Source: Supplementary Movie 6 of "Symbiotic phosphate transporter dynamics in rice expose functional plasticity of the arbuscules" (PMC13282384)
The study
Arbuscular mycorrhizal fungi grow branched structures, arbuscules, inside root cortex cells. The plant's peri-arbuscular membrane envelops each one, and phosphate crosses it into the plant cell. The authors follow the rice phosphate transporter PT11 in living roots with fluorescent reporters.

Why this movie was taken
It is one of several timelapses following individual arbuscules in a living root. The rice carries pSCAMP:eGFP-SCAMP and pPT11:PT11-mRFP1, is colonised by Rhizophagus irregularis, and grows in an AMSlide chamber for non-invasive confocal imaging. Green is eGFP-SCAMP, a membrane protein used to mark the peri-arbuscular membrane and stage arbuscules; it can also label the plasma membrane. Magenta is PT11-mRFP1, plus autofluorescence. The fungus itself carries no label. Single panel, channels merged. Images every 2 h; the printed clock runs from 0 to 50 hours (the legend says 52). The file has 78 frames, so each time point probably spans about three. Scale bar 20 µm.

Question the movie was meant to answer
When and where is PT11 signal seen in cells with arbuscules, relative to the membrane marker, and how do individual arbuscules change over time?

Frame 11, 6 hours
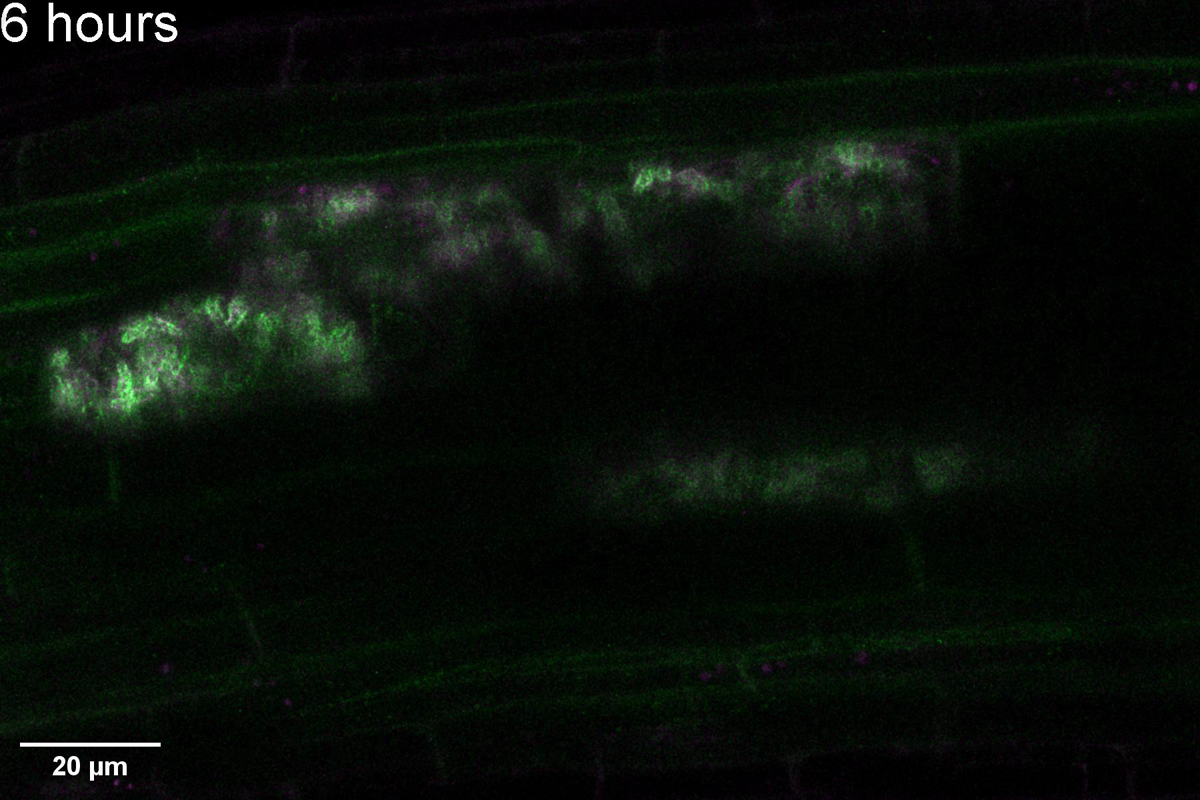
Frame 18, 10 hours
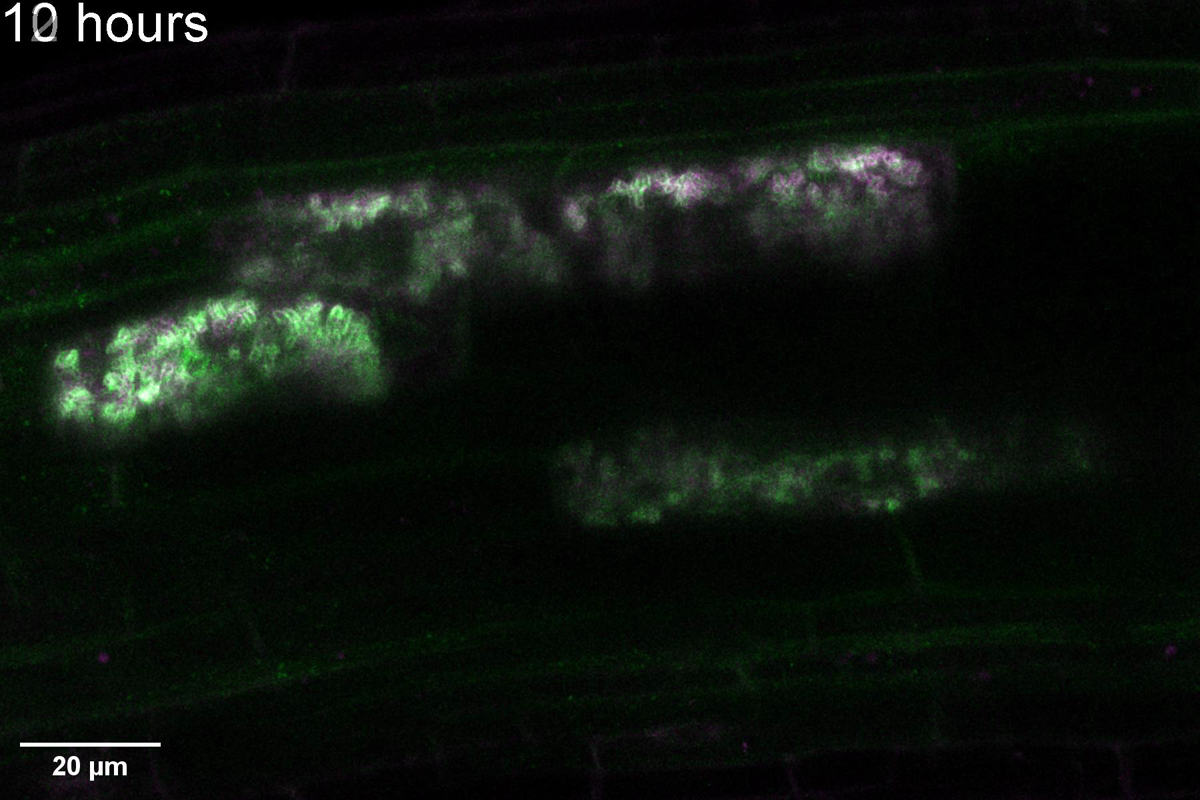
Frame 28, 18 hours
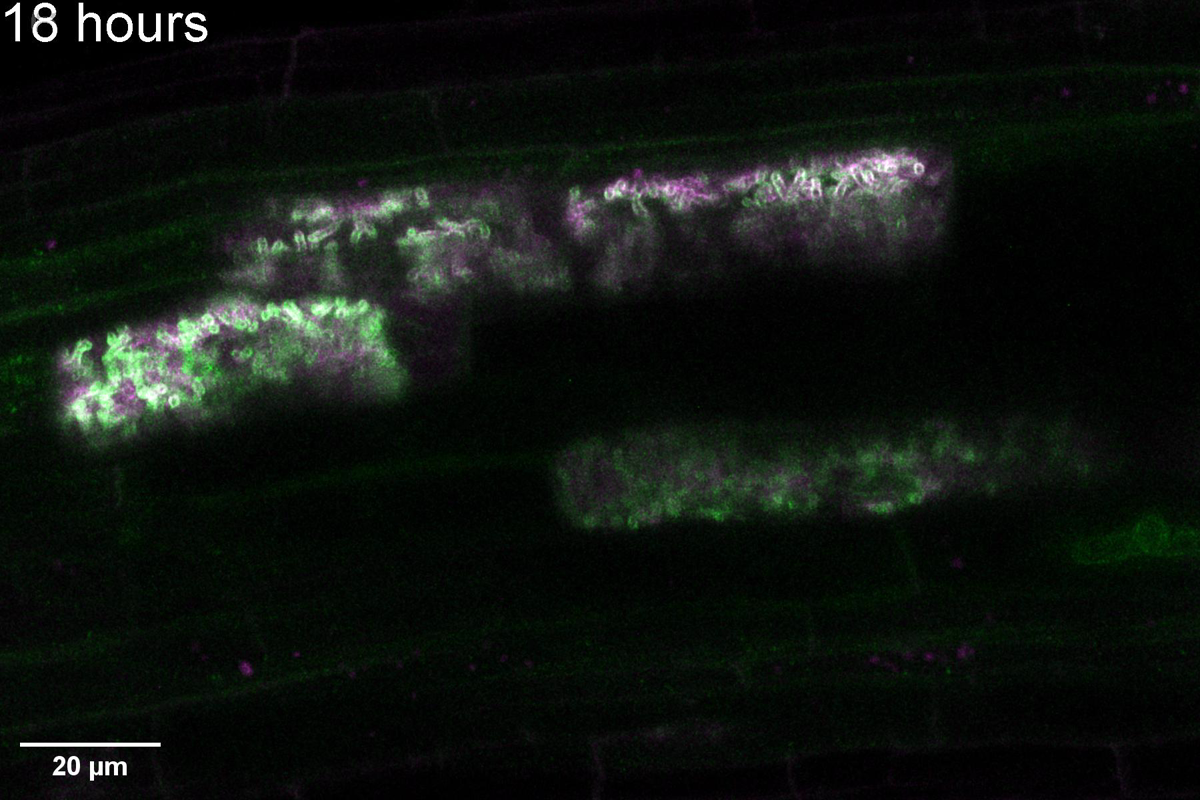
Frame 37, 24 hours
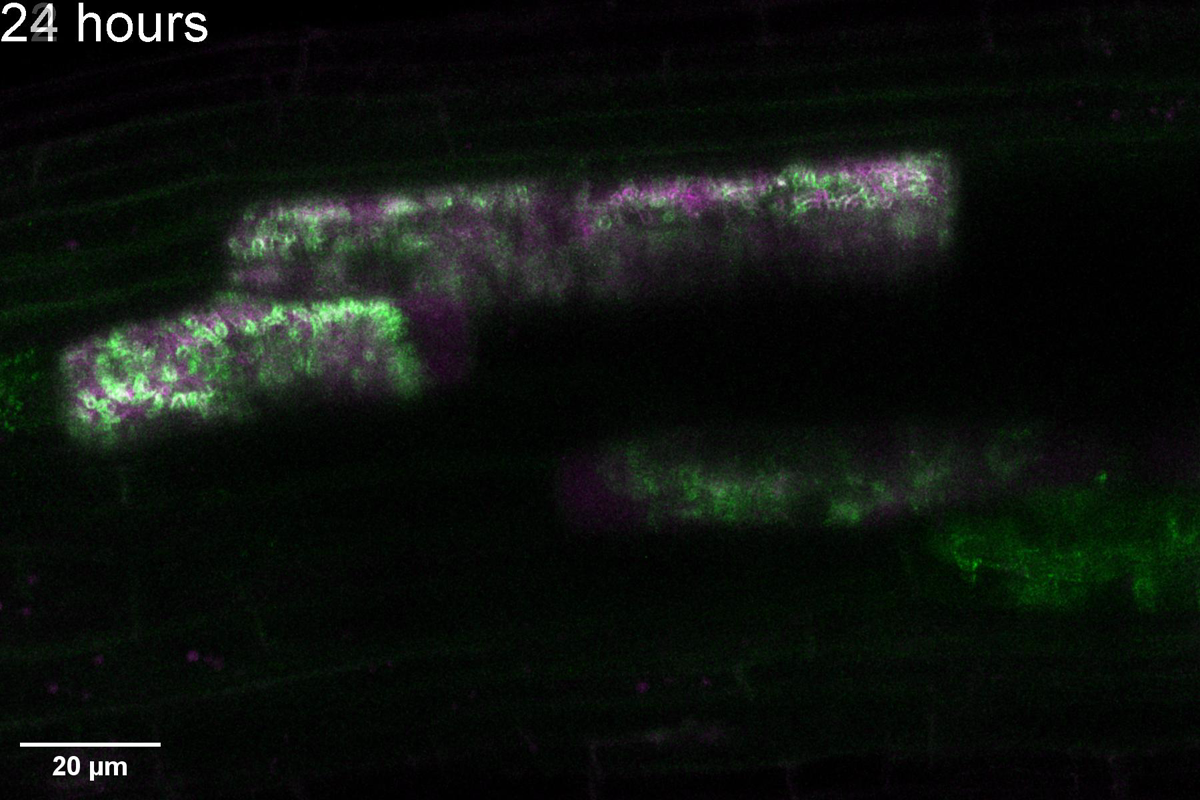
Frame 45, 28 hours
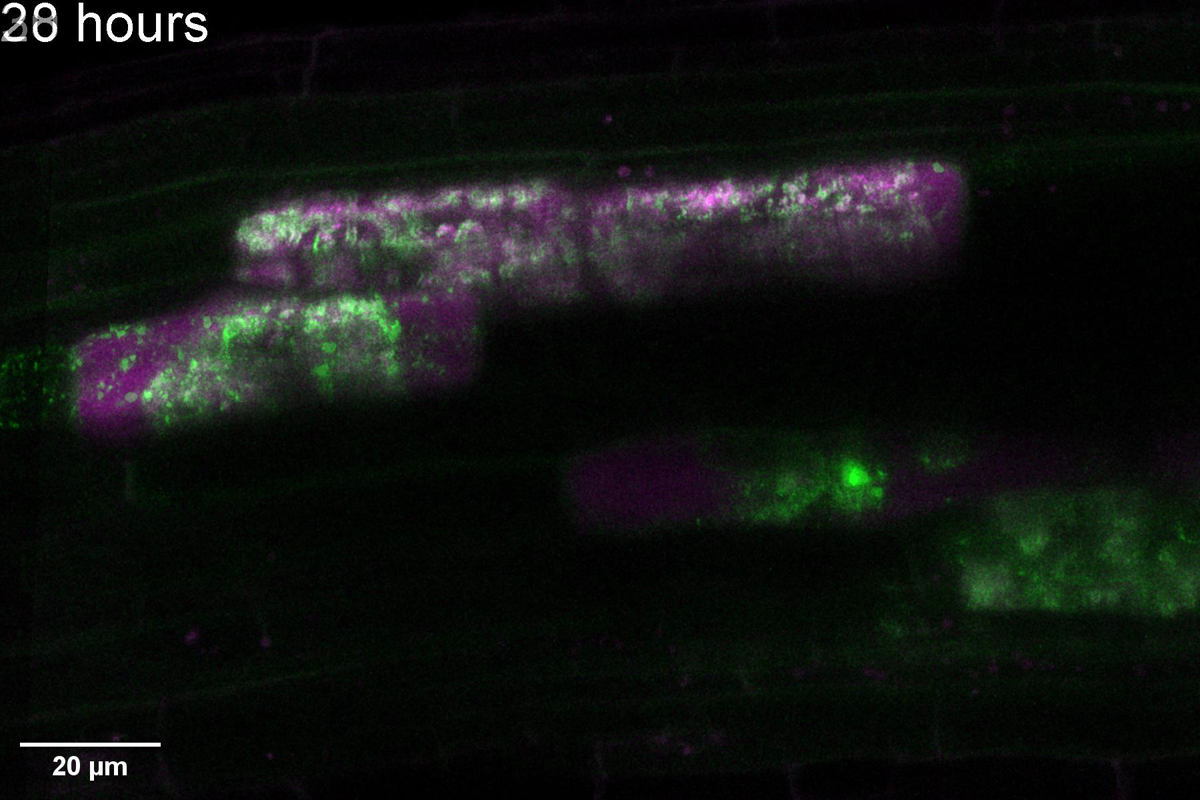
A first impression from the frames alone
Diffuse PT11-channel signal builds up about 20 h before this arbuscule retracts. Seen: an even PT11-channel haze fills the unoccupied cell end, stops at the end wall and carries little SCAMP. It is faint from about 6 h, clear by 18-24 h and still rising while the adjacent branches are intact and slightly advancing. Retraction starts only at about 26 h. Known: mRFP1 survives vacuolar conditions better than GFP. Inference: the host may send PT11, or its tag, to the vacuole throughout the arbuscule's working life, so transporter level would reflect continuous delivery and turnover and not only synthesis followed by a final collapse.

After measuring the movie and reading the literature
Transporter tag signal precedes arbuscule collapse in some cells
In one rice root cell, and less certainly in two others, red signal from a tagged phosphate transporter builds up in the fungus-free part of the cell hours before the fungal structure visibly shrinks, perhaps because some transporter or its tag is already going to the vacuole.

The tests that would settle the compartment and the mechanism could not be run: there is no vacuole-membrane marker, no matched root without mRFP1, and no way here to follow a pulse of protein. What follows is about timing.

Rice cells put the phosphate transporter PT11 on the membrane around an arbuscule's fine branches. The paper says that PT11 leaves this membrane on collapse and that its mRFP1 tag stays visible in the vacuole. Does that signal begin earlier?

In the left-hand cell of Movie 6, branches leave one end empty. Red there rises from background at 0-2 h to 6.9 at 6 h, 15 at 14 h, 27 at 20 h and 32 at 24 h, peaking at 55 at 32 h. The authors date collapse of this cell to 26 h (Fig. S9D). The haze is flat from the branch front to the end wall and then drops sharply, unlike blur. It passes smoothly into the red space that fills the cell after collapse, which the authors call vacuole. Fig. S6 shows a similar off-branch red excess in a mature cell.

Several measurements weaken the step to lifelong turnover. Branch red next to the haze already falls from 103 at 18 h to 89 at 24 h, so late haze may be early loss. Green in the same box nearly doubles by 20 h before falling back. The haze tracks the integral of arbuscule red (r = 0.997), but elapsed time does about as well (0.988).

Across five PT11 movies, one free cell end each, build-up before collapse is clear in one, present with caveats in two, absent in one, and not scorable in one. Movie 3's end may belong to another cell and its arbuscule is dimming; Movie 5's lies at the frame edge with rising green; Movie 2's stays dark until collapse; Movie 4's is invaded by branches. So the haze is not general.

For this cell I favour vacuolar mRFP1 before visible collapse (about 65%) over early hidden collapse, ER or cytoplasmic PT11, blur or autofluorescence. Whether it is intact PT11, a cleaved tag, or protein that never reached the membrane is untested.

The source paper reports vacuolar mRFP1 with collapse, and a reviewer noticed vacuolar haze; I found no statement or plot of earlier build-up in what I read. Vacuolar degradation of related PHT1 transporters is known. What remains new is timing in few cells: a new case of a known kind.

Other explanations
1) Early, not yet visible start of collapse, about 12%: vacuolar, but a prelude to senescence. For: branch red declines from 18 h, the rise steepens toward 26 h, Movie 2 shows haze only at collapse. Against: haze begins at about 6 h, while branch red is still climbing.
2) New PT11-mRFP1 in ER or thin cytoplasm, about 12%. For: synthesis is active and a projection cannot resolve a thin layer. Against: even haze, continuity with the post-collapse compartment, and red without matching eGFP in Fig. S6Aii.
3) Blur or overlap, about 6%. For: a gradient near the upper neighbour and some green rise. Against: flat plateau, sharp end-wall drop, outside control mostly near background.
4) Autofluorescence, about 5%. Against: absent at 0-2 h and appears with PT11; the unnamed grey line in Fig. S6Bii, which I infer is autofluorescence, is low. No matched control, so not excluded.

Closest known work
Nearest, opened: PMC13282384 (source). Same reporter and the same vacuolar mRFP1, reported with collapse. What is left as new is only the timing: build-up hours before the authors' own collapse mark in this cell.
Opened in passages: PMC13655796 (review). Says the factors mediating PT4/PT11 retention at, or removal from, the peri-arbuscular membrane remain largely unknown, and cites internalisation and vacuolar degradation of Arabidopsis PHT1;1 and NLA-driven vacuolar degradation of PHT1s. Same process class; different proteins and setting. It summarises Kobae and Hata 2010 and Pumplin and Harrison 2009 (not opened), which used GFP fusions.
Search results only: PMC10748377, PMC3534617, PMC7253699.

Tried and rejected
Blur test (outside-wall box, x and y profiles): blur is not the main cause. Saturation: negligible. Cross-faded frames: avoided. Integral model: no better than elapsed time in any useful sense. Texture: inconclusive. Boxes that failed: the lower-cell end box lay outside the cell; Movie 4's box was invaded by branches; Movie 5's 'outside' box fell near or on the lower-right cell and rose to 12, so it is not a clean background. Movie 2: a real negative.

